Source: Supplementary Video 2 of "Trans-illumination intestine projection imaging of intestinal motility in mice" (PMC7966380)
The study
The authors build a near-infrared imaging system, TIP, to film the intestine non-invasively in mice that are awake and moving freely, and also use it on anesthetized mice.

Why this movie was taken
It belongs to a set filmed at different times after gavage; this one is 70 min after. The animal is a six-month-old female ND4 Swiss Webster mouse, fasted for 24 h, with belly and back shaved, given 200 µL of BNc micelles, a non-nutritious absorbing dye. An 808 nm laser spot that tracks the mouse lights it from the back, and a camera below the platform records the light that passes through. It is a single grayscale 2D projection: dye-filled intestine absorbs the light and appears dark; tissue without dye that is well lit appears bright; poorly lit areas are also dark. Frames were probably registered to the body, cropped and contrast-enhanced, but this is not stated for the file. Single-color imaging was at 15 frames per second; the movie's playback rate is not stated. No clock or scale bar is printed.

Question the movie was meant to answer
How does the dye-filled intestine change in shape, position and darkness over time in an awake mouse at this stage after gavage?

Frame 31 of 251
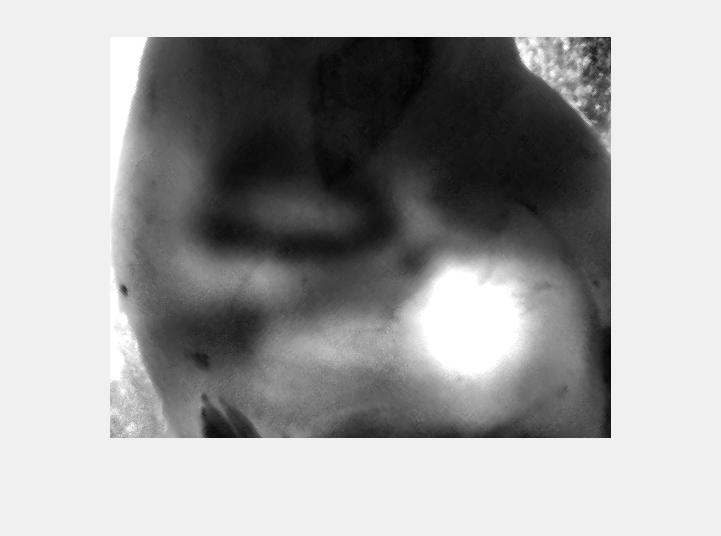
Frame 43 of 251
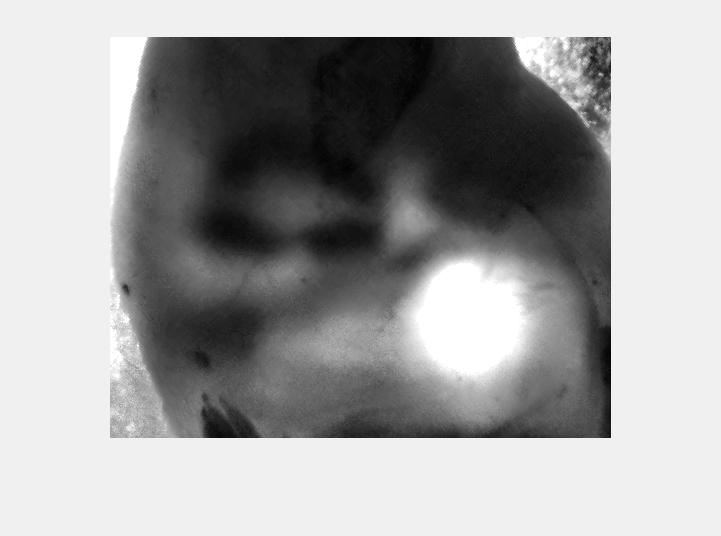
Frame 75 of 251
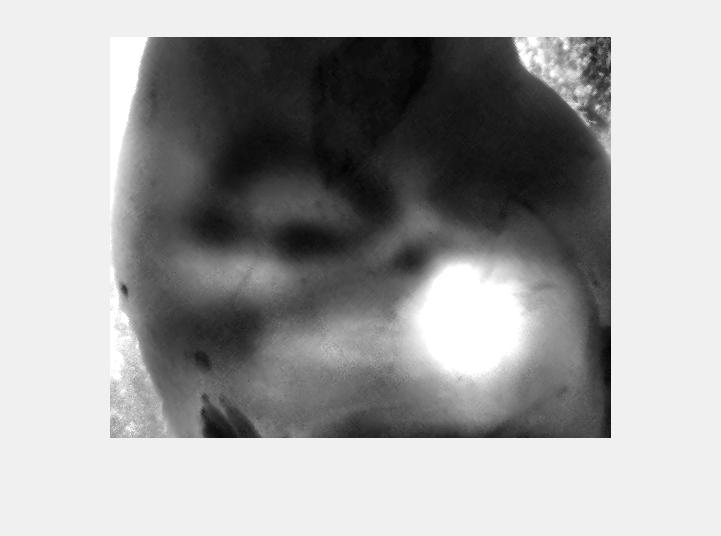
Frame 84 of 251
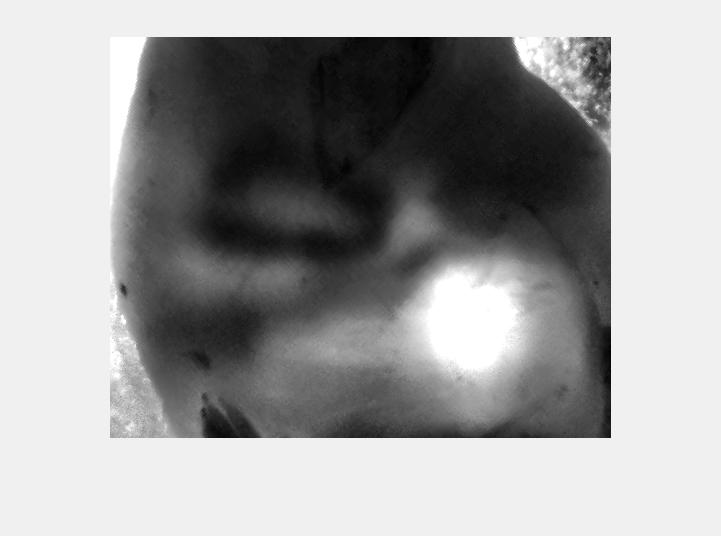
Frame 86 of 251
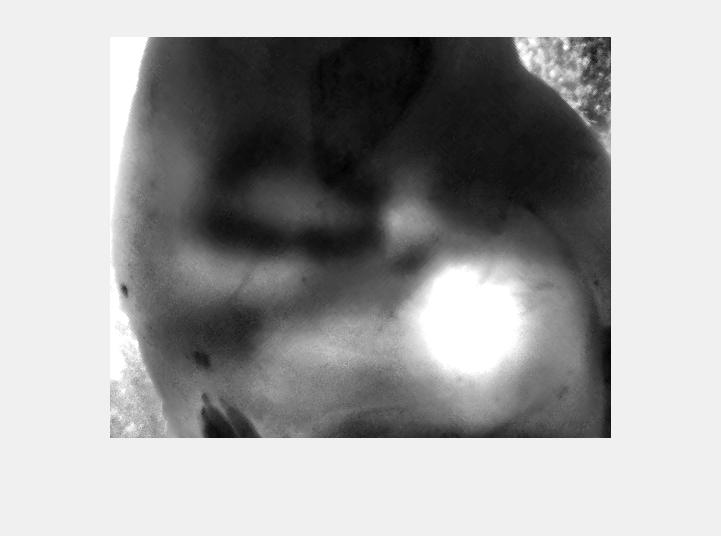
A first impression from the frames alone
Constriction lattice creeps toward the flank from cycle to cycle. Seen: while a ring is closed it stays put, yet successive waists and necks tend to re-form slightly nearer the flank while skin marks stay fixed. Inference: if two pacemaker rhythms set the pattern, an inexact frequency ratio would make a standing pattern drift slowly. The drift could then produce weak net transport hidden inside mixing. Bowel sliding under fixed rings is the main alternative.

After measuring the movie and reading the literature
Gut squeeze pattern creeps while rings stay put
In a mouse gut that is mixing its contents, each squeezing ring nearly stays still while it lasts, but the next ring near the same place forms a little further along in the same direction, so the whole pattern creeps without visible sliding of the gut.

What could not be tested comes first: cause, transport and wall position. There are no electrical recordings, no wall markers, and no measured non-segmenting control.

The small intestine mixes by squeezing shut in rings, then opening and squeezing in between. The first reader thought each set of rings forms a little nearer the flank than the last. A kymograph of the lower limb shows it. In 47 of 47 rings the nearest return lies flankward, by 16.6 px per 15.6 frames; shuffled positions give zero. These links belong to one lattice, so they count as one limb, not 47 independent events. While closed, rings do not move with the pattern (+0.25 +/- 0.14 px/frame), and the same estimator sees a synthetic slide.

That counts against bowel continuously sliding under fixed rings. Skin marks hold to 0.2 px. The bend and upper limb stay within a few pixels; the loop's inner island does shift 17 px and the dye front advances about 72 px, but a ring row advances about 155 px in 152 frames. A jerky slide between closures is not excluded.

The creep repeats in 3 of 3 usable limbs of two other movies: 49/49 and 20/20 returns in the awake 2.5 h animal, continuous round the bend, and 27/27 under anaesthesia after breathing frames were removed. It runs with the authors' arrow in two movies and against it in the third, so I do not call it aboral.

One measurement tempers the word 'creep'. After 40 frames rings return almost in place, shifted about 8 px the other way, with equal correlation. Drift is therefore a statement about successive nearest rings. The lattice resolves into two opposed waves, 0.0527 and 0.0732 cycles per frame, and a difference component moving flankward at 1.05 px/frame, matching the step. The stronger wave runs away from the flank. Similar sets appear in 4 of 4 limbs, though one limb has an unexplained extra peak.

I infer a slow wave modulated by a second, slowly travelling rhythm; no standing pattern with an inexact ratio is required. Optics cannot identify pacemaker cells, and frequency-step modulation with a single sideband (PMC7494877) is a live rival, since no upper sideband was found.

The authors plot these maps in Fig. 2b and 2d, where the slant is visible, and say that segmentation comes from slow waves meeting a much slower propagating wave. In what I read they do not measure drift or ring stationarity. Figs 4-8 and some supplementary maps were not viewed, and the key modelling papers could not be opened. This is a clean measurement of a known kind of pattern.

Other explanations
1) Bowel sliding under fixed rings: ~0.07 as main cause. A row moves about 155 px in 152 frames, but closed rings do not slide with it; bend edge 396-403 px, upper-limb edge 206-211 px. Against my reading: the island inside the loop does shift 17 px flankward, so a small part may be displacement; a jerky slide between closures is not excluded because no wall marker is visible. 2) Registration drift: rejected, skin marks stable to 0.2 px. 3) Dye-front advance: about 72 px in 240 frames, 3-4 times slower than the lattice; real, but not the pattern's carrier. 4) Linking choice: random is rejected, but 'creep' depends on linking nearest successive rings; 40-frame links show near-fixed sites with small opposite shift. 5) Single pacemaker chain with frequency steps and dislocations, giving single-sideband modulation: ~0.3, open; needs longer records. 6) Breathing in movie 4: period about 21 frames, near half the 41-frame return; drift survives removal, but residue from interpolating a third of the frames is possible.

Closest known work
Nearest opened: PMC7966380 (source): same data, same two-rhythm explanation with a slowly propagating modulator. Left as new: the measured per-cycle step, near-stationary rings, and the two opposed components, in 4 limbs of 3 movies. PMC7494877 (opened, passages): ex vivo small intestine, amplitude/frequency modulation at frequency steps with a single lower sideband; discusses ICC-DMP phase-amplitude coupling and cites Huizinga 2015 on propagation velocity; no ring drift in the passages read. PMC3989585 (opened, passages): segmentation as stationary or very short propagating contractions, low-frequency ICC-DMP activity modulating slow waves; no drift in the passages read. PMC4740389 (opened, passages): mouse slow waves 50 to 40/min, frequency steps and dislocations, kept separate from phase-amplitude modulation. Huizinga 2014, PMC4885742: tried, not open. Huizinga 2015: only the title seen; from memory, as a lead, it models segmentation with a slow ICC-DMP component, which would predict this drift, so novelty cannot be secured.

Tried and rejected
Rejected: random ring positions (shuffle), registration jitter, dye-front carriage, continuous sliding (synthetic positive control), breathing as sole source in movie 4. Sought and not found: upper sideband; sum-frequency component is only 0.6% of A. Results against or unhelpful: 40-frame links drift the opposite way; flankward power is the minority; in-ring motion is small but non-zero in movie 3 upper (+0.14 +/- 0.05, with the drift) and possibly in movie 2 (+0.25 +/- 0.14, against it); island shift of 17 px; movie 4 left limb unusable; movie 4 drift runs against the authors' arrow, so 'aboral' is not established. Scale and time base not fixed: Fig. 2, Fig. 3b and frame counts point to different rates. Not run: non-segmenting control, ring-to-dye transport test, peristaltic movie 1.

